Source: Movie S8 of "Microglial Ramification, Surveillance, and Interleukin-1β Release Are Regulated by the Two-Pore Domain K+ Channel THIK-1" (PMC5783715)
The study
The authors use patch clamping in rat and mouse brain slices, and two-photon imaging in slices and in living mice, to study how microglia move their processes, and test the roles of the potassium channel THIK-1 and the ATP/ADP receptor P2Y12.

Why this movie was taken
It compares microglia in living, urethane-anaesthetised mice, in barrel cortex about 150-200 µm below the surface. Top row: wild type (P23). Bottom row: THIK-1 knockout (P22). Microglia express eGFP under the Iba1 promoter. In each row, left: maximum-intensity projection of the labelled cell; middle: the same image made black and white (binarised); right: cumulative plot, where each pixel stays white once a process has entered it. Graphs at far right (blue wild type, orange knockout): cumulative pixels surveyed, and surveillance index (pixels gained plus lost between successive frames, normalised to the wild-type cell's mean). Stacks were taken every 60 s; the graph axes run to 20 min. Scale bar 20 µm.

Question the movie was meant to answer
Does the presence or absence of THIK-1 make any difference to the shape of microglia and the movement of their processes in the living brain?

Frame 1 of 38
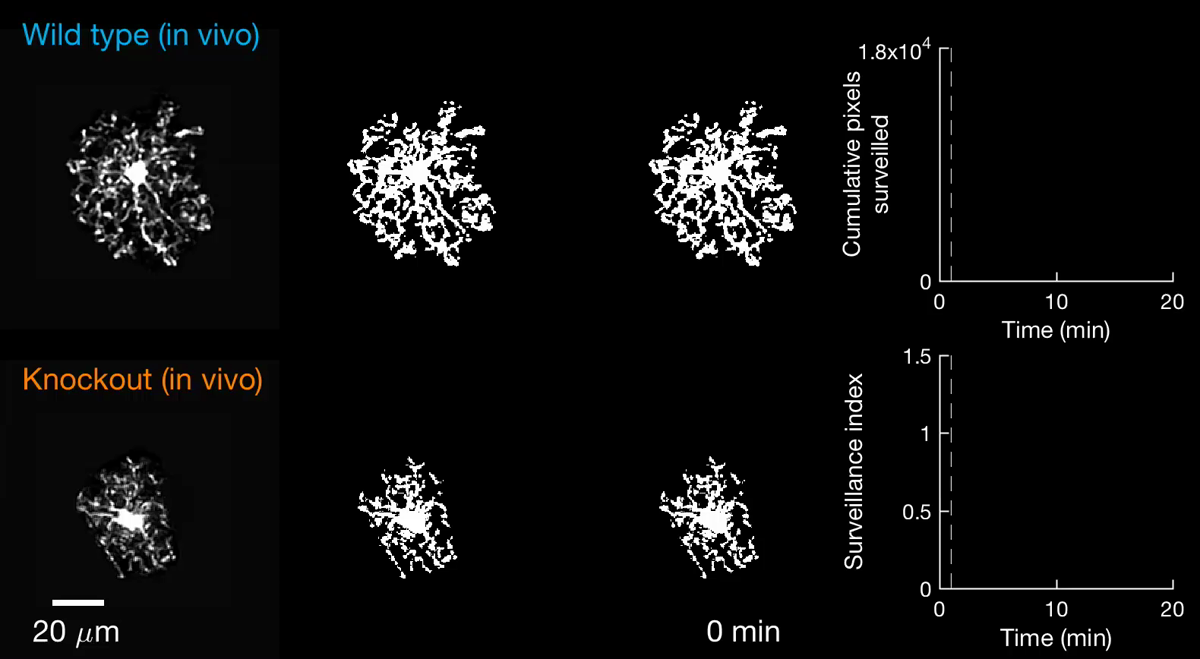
Microglia, the brain's resident immune cells, survey the tissue from a soma that mostly stays put, constantly extending and retracting fine, actin-driven branches between neurons, synapses and vessels. THIK-1 is a two-pore-domain channel whose K+ leak is known from other work to help hold the microglial membrane near a negative resting potential. P2Y12, by contrast, is the ATP/ADP receptor that steers processes toward injury. No lesion is described here, so the movie tests baseline surveillance: does losing the K+ leak change branching and motility in an intact, though anaesthetised, cortex?

At 0 min both cells look ramified rather than amoeboid, so neither shows obvious full activation. The wild-type microglion sends branches in all directions from a compact soma and fills a domain roughly 55-65 µm across, with many curling terminal branches. The knockout cell holds a smaller territory, about 40-45 µm, with shorter, sparser arbors. Its binarised processes break into fragments, probably because thin, dim branches fall below threshold.

A smaller arbor would fit a role for THIK-1 in maintaining branching, but one cell per genotype could simply differ individually or in labelling. Motility is still unknown: the cumulative maps equal the starting outlines and the graphs are empty.

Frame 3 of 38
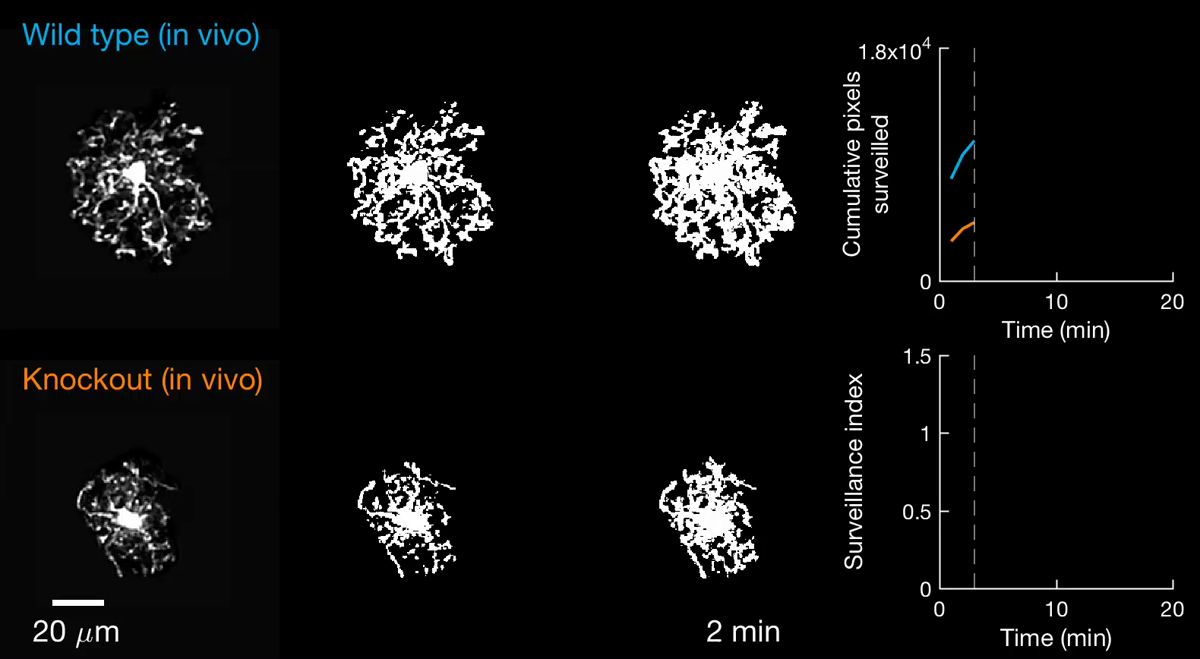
Both microglia are surveying: their processes shift within the existing territory while the somata stay put. In the wild-type cell, the terminal branches rearrange between scans, and the cumulative map gains ground mostly by filling gaps inside the arbor. Known actin-driven extension and retraction would explain this, letting the cell sample nearby synapses without migrating.

The THIK-1 knockout cell is not frozen. A curved branch becomes clear on one flank by 1 min, and a long thin process reaches the opposite upper edge by 2 min. So it can carry some long branches, though its arbor remains smaller and sparser.

Cumulative coverage rises from about 8,000 to 10,900 pixels in wild type and from 3,100 to 4,500 in the knockout. The wild-type cell gains roughly twice as much, but relative to starting area the knockout gains at least as much. So far, the deficit probably reflects fewer processes rather than slower ones, although dim branches crossing threshold could inflate the knockout's gain.

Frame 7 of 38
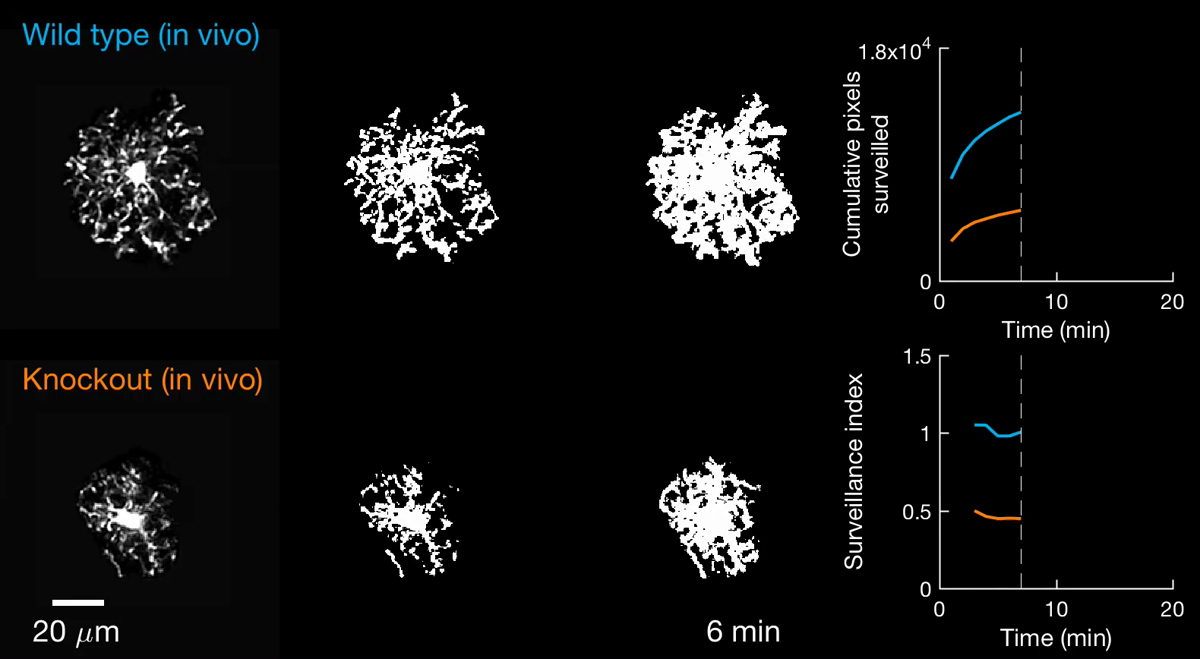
Both microglia keep surveying at a nearly steady rate, and the first surveillance-index values now separate them: about 1.0 for the wild-type cell and 0.45-0.5 for the THIK-1 knockout. In each cell extension and retraction balance, because total process area stays within about 7% of its start while the pattern changes. Wild-type branches still mostly rework gaps inside the arbor, but one upper tip ends about 3 µm farther out by 6 min, plausible for actin-driven extension. In the knockout, the long upper process seen at 2 min breaks up at 3 min, its outer part reappears at 5 min, and a faint trace still reaches the same spot at 6 min. It therefore more likely dimmed or left the brightest planes than retracted.

Coverage reaches about 13,000 pixels in wild type and 5,500 in the knockout, roughly 1.6 and 1.8 times their starts. Both curves flatten as processes increasingly revisit sampled ground. The index is not corrected for cell size, and the knockout's value, just under half, is no lower than its starting area would predict (about 40% of wild type). This supports the earlier view that less branching, rather than slower movement of each branch, probably explains most of the deficit in this pair.

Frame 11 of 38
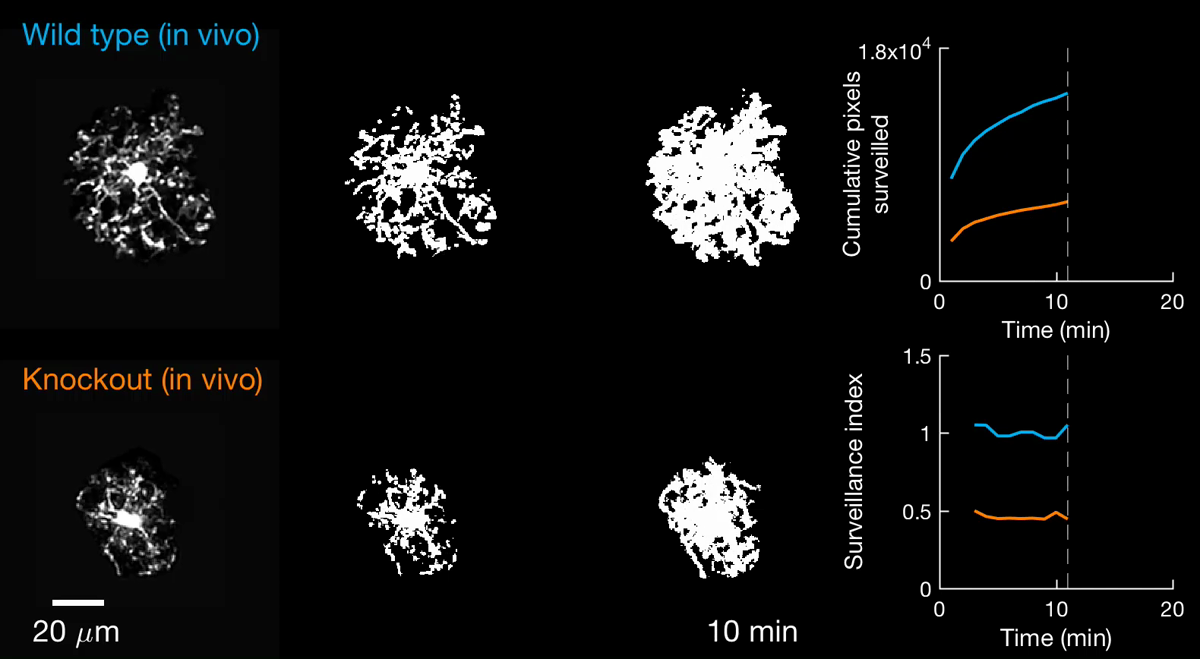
Both microglia keep surveying within their established territories, with no sign that either is speeding up or stalling. The wild-type cell trades branches locally: an upper-left branch breaks up by 10 min, while a roughly 30 µm process toward the lower-right edge becomes continuous at 7 min and persists. Extension over that whole length in one minute would be far faster than the few µm/min reported for microglial processes, so a mostly existing branch probably thickened, shifted or brightened. In the knockout, the lower-left process fragments and reappears between scans, so threshold flicker probably contributes to its apparent turnover.

From 6 to 10 min, the wild type adds about 1,500 new pixels and the knockout about 650, each near 20% of starting area. The surveillance indices also stay separated, near 1.0 and 0.45-0.5. This persistent gap still fits a smaller, less branched arbor limiting surveillance without THIK-1, although this single pair cannot establish cause.

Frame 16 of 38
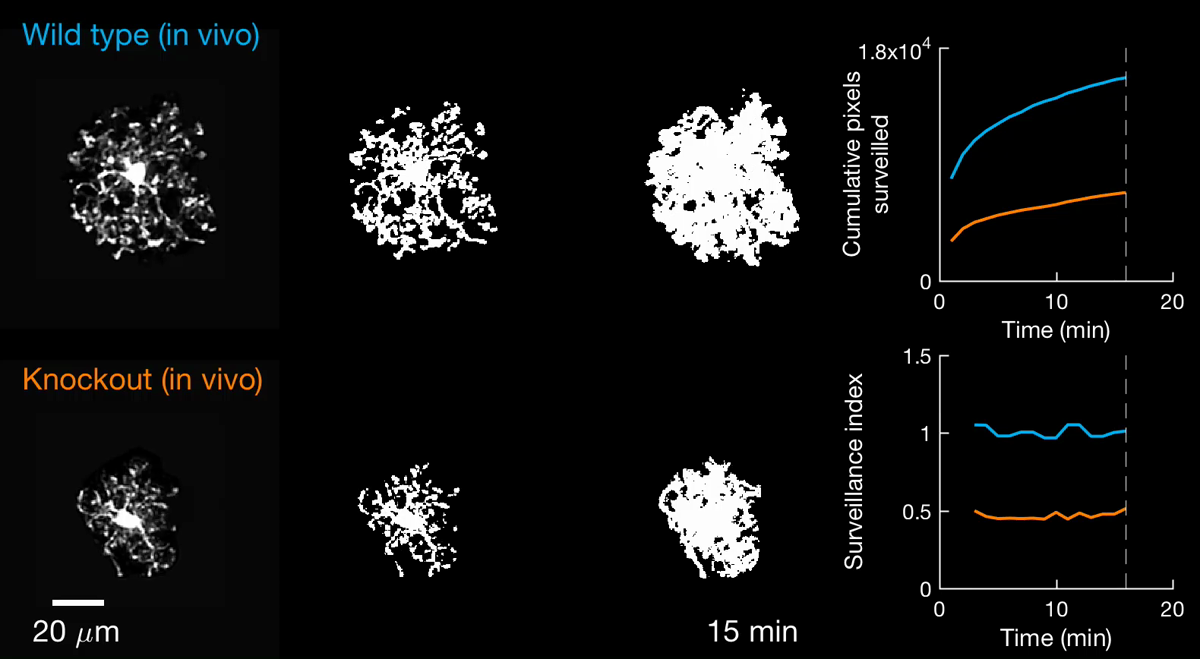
Both microglia keep turning over their processes at an unchanged pace, but the wild-type cell now finds less unvisited tissue. Its surveillance index holds near 1.0 while its cumulative curve flattens, adding about 1,200 pixels from 10 to 15 min against roughly 1,500 over the preceding 4 min. Branches must therefore be revisiting sampled ground: the remaining gaps in the cumulative map shrink while its outline barely expands. One upper tip pulls back about 3 µm by 13 min and stays short, probably by local actin disassembly, while branches below the soma rearrange into curving loops.

In the knockout, a process toward the lower right becomes more distinct by 14-15 min as the lower-left one fragments again. The cell adds about 720 pixels, roughly 24% of its starting area versus 16% in wild type, though it too finds new ground a little more slowly than before. Its index drifts to about 0.5, within its earlier range. So this THIK-1-deficient cell still shows no clear slowing per unit of arbor, although threshold flicker may inflate its turnover.

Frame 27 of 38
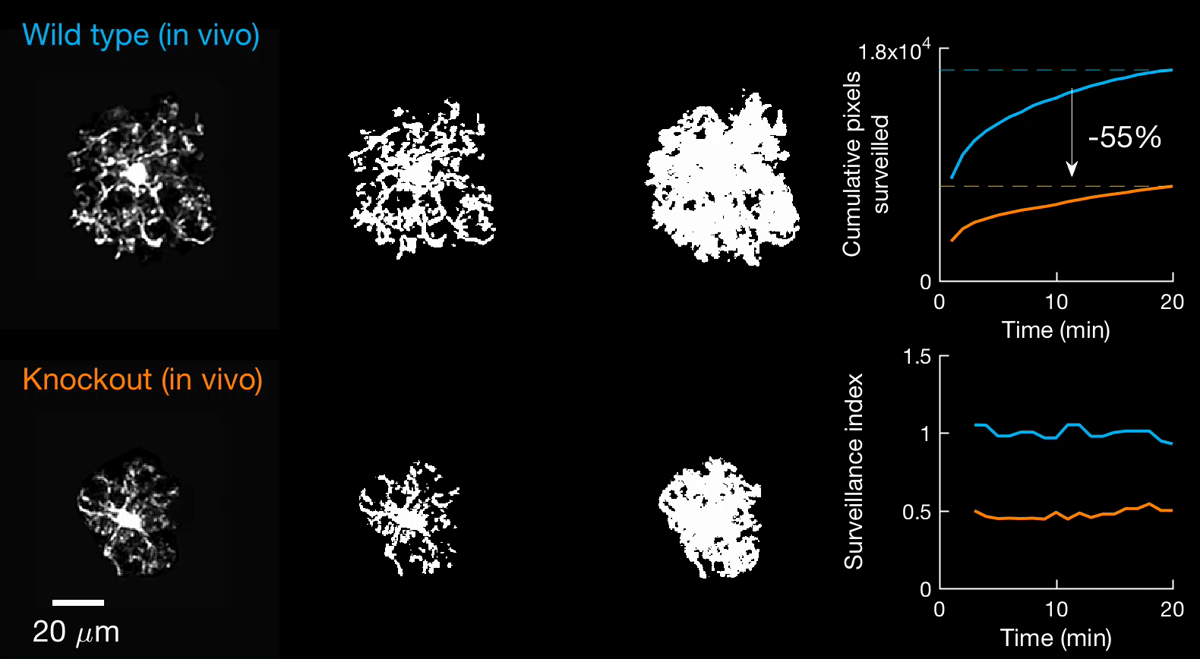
Both microglia kept surveying until imaging ended at 19 min, with their somata and territories essentially unchanged; the later frames only hold that last scan. The wild-type cell was finding little new tissue: from 15 to 19 min it added about 580 pixels (7% of its starting area), its branches mostly retracing sampled ground. Its long lower-right process shows this: by 16 min the tip appears about 8 µm longer and curls into a hook that lasts to the end, yet most of that path had been entered before. The THIK-1 knockout added about 480 pixels (16%), still filling gaps inside a small arbor whose radial branches look more continuous.

The knockout finishes at roughly 7,300 pixels against 16,300, the marked 55% deficit. It began about 60% lower, so the difference was present at the outset and narrowed slightly. The indices end near 0.5 and 0.93, the small late wild-type dip being close to earlier fluctuations. For this pair, this strengthens the view that the knockout's lower surveillance mainly reflects reduced branching. Perhaps lost K+ leak depolarises the membrane and disturbs process maintenance, but voltage is not measured, threshold flicker may inflate knockout coverage, and this is one pair of cells.

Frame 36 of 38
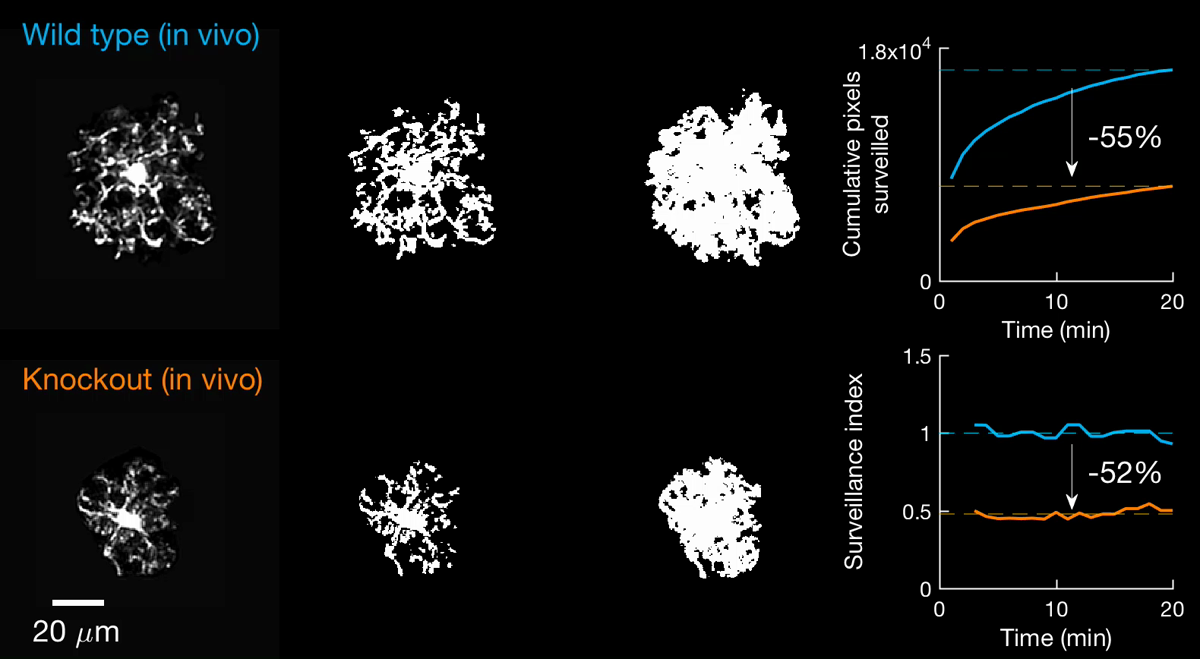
Neither microglion changes here, because the last scan is still held. The added mean lines put the THIK-1 knockout's surveillance index 52% below wild type, close to its 55% deficit in area covered. The gap is sustained: even the knockout's busiest minute turned over less than the wild-type cell's quietest.

The knockout has about 60% less process area, so its turnover per unit of area is roughly 1.25-fold wild type. Most of that excess is expected from thinner, more broken outlines, which change more pixels for the same small movement; allowing for outline length, the two cells are nearly equal (about 1.05 to 1.15-fold). For this pair, the answer is that both shape and surveillance differ: the cell lacking THIK-1 has a smaller, sparser arbor, but its remaining branches still move. THIK-1 probably supports building or keeping branches. Its link to membrane potential is a guess here, and in other work brief optogenetic depolarisation of microglia barely changed their shape or baseline surveillance (PMC7798195), so any voltage effect may need to be long-lasting. One pair cannot exclude ordinary cell-to-cell variation.

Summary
Microglia survey the brain by extending and retracting fine, actin-driven processes from a soma that stays in place. THIK-1 is a K+ leak channel that, from other work, sets the microglial resting potential near -40 mV (PMC8545484). At 0 min the wild-type cell fills a domain about 55-65 µm across with many curling branches, while the THIK-1 knockout has a smaller, sparser arbor of about 40-45 µm.

Both cells remodel throughout, with fixed somata and nearly fixed outer borders. Extension and retraction balance, so each cell's total process area varies by only a few per cent while its branches rearrange. New ground comes fastest in the first few minutes, then more slowly as branches increasingly retrace sampled tissue. By 19 min wild-type coverage rises from about 8,000 to 16,300 pixels and knockout coverage from 3,100 to 7,300. Turnover stays steady, with an index near 1.0 in wild type and mostly 0.45-0.55 in the knockout. The knockout therefore surveys less from the start, without visibly stalling. Reduced branching probably explains most of this, perhaps through a depolarised membrane, but voltage was not measured.

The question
In this pair, the cell lacking THIK-1 differs in both shape and surveillance. Frame 1 shows its smaller, sparser arbor before any movement is scored. Frames 7 and 11 show its processes still rearranging, with about half the wild-type index. Frame 27 gives a final coverage deficit of 55%, and frame 36 a mean index deficit of 52%. A brain-slice pair in another movie of this study shows a similar gap (49% and 52%).

The movie answers the question only partly. The difference is clear and sustained, but one cell per genotype cannot exclude individual variation, labelling brightness or depth. The index also scales with arbor size, so the movie does not show that individual branches move more slowly.

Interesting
1. The knockout's turnover per unit of process area is about 1.25-fold wild type, but only about 1.05 to 1.15-fold once its longer outline per area is allowed for. The slice pair behaves alike. THIK-1 may therefore support building or keeping branches more than the motility machinery. I am moderately unsure: in both cells about 40% of the area lost in one scan is back in the next, so rapid fluctuation and threshold flicker contribute. Tracking tip speeds and branch lifetimes in brighter cells, with acute THIK-1 block, would test this.

2. Both domains grow only about 12-16% in area while the interior fills; in the slice movie they grow by half or more over the same time. Surveillance in the living cortex may be confined by neighbours or by limits on branch length. The cause is a guess, and each cell here is cut out from its surroundings (in related work from this line, by a hand-drawn outline with everything outside erased, PMC6916289), so neighbours cannot be seen and the outline itself could trim tips. The uncropped recording would show whether neighbours occupy the space a small knockout arbor leaves. Removing a neighbour, with controls for the injury response, would show whether the border moves.

3. Wild-type terminal branches form loops about 10 µm wide below the soma and toward the lower right (frames 1, 11 and 27). They could wrap neuronal somata or capillaries, but projection can make separate branches look like rings, so confidence is low. Three-dimensional imaging with neuronal and vascular labels would decide.

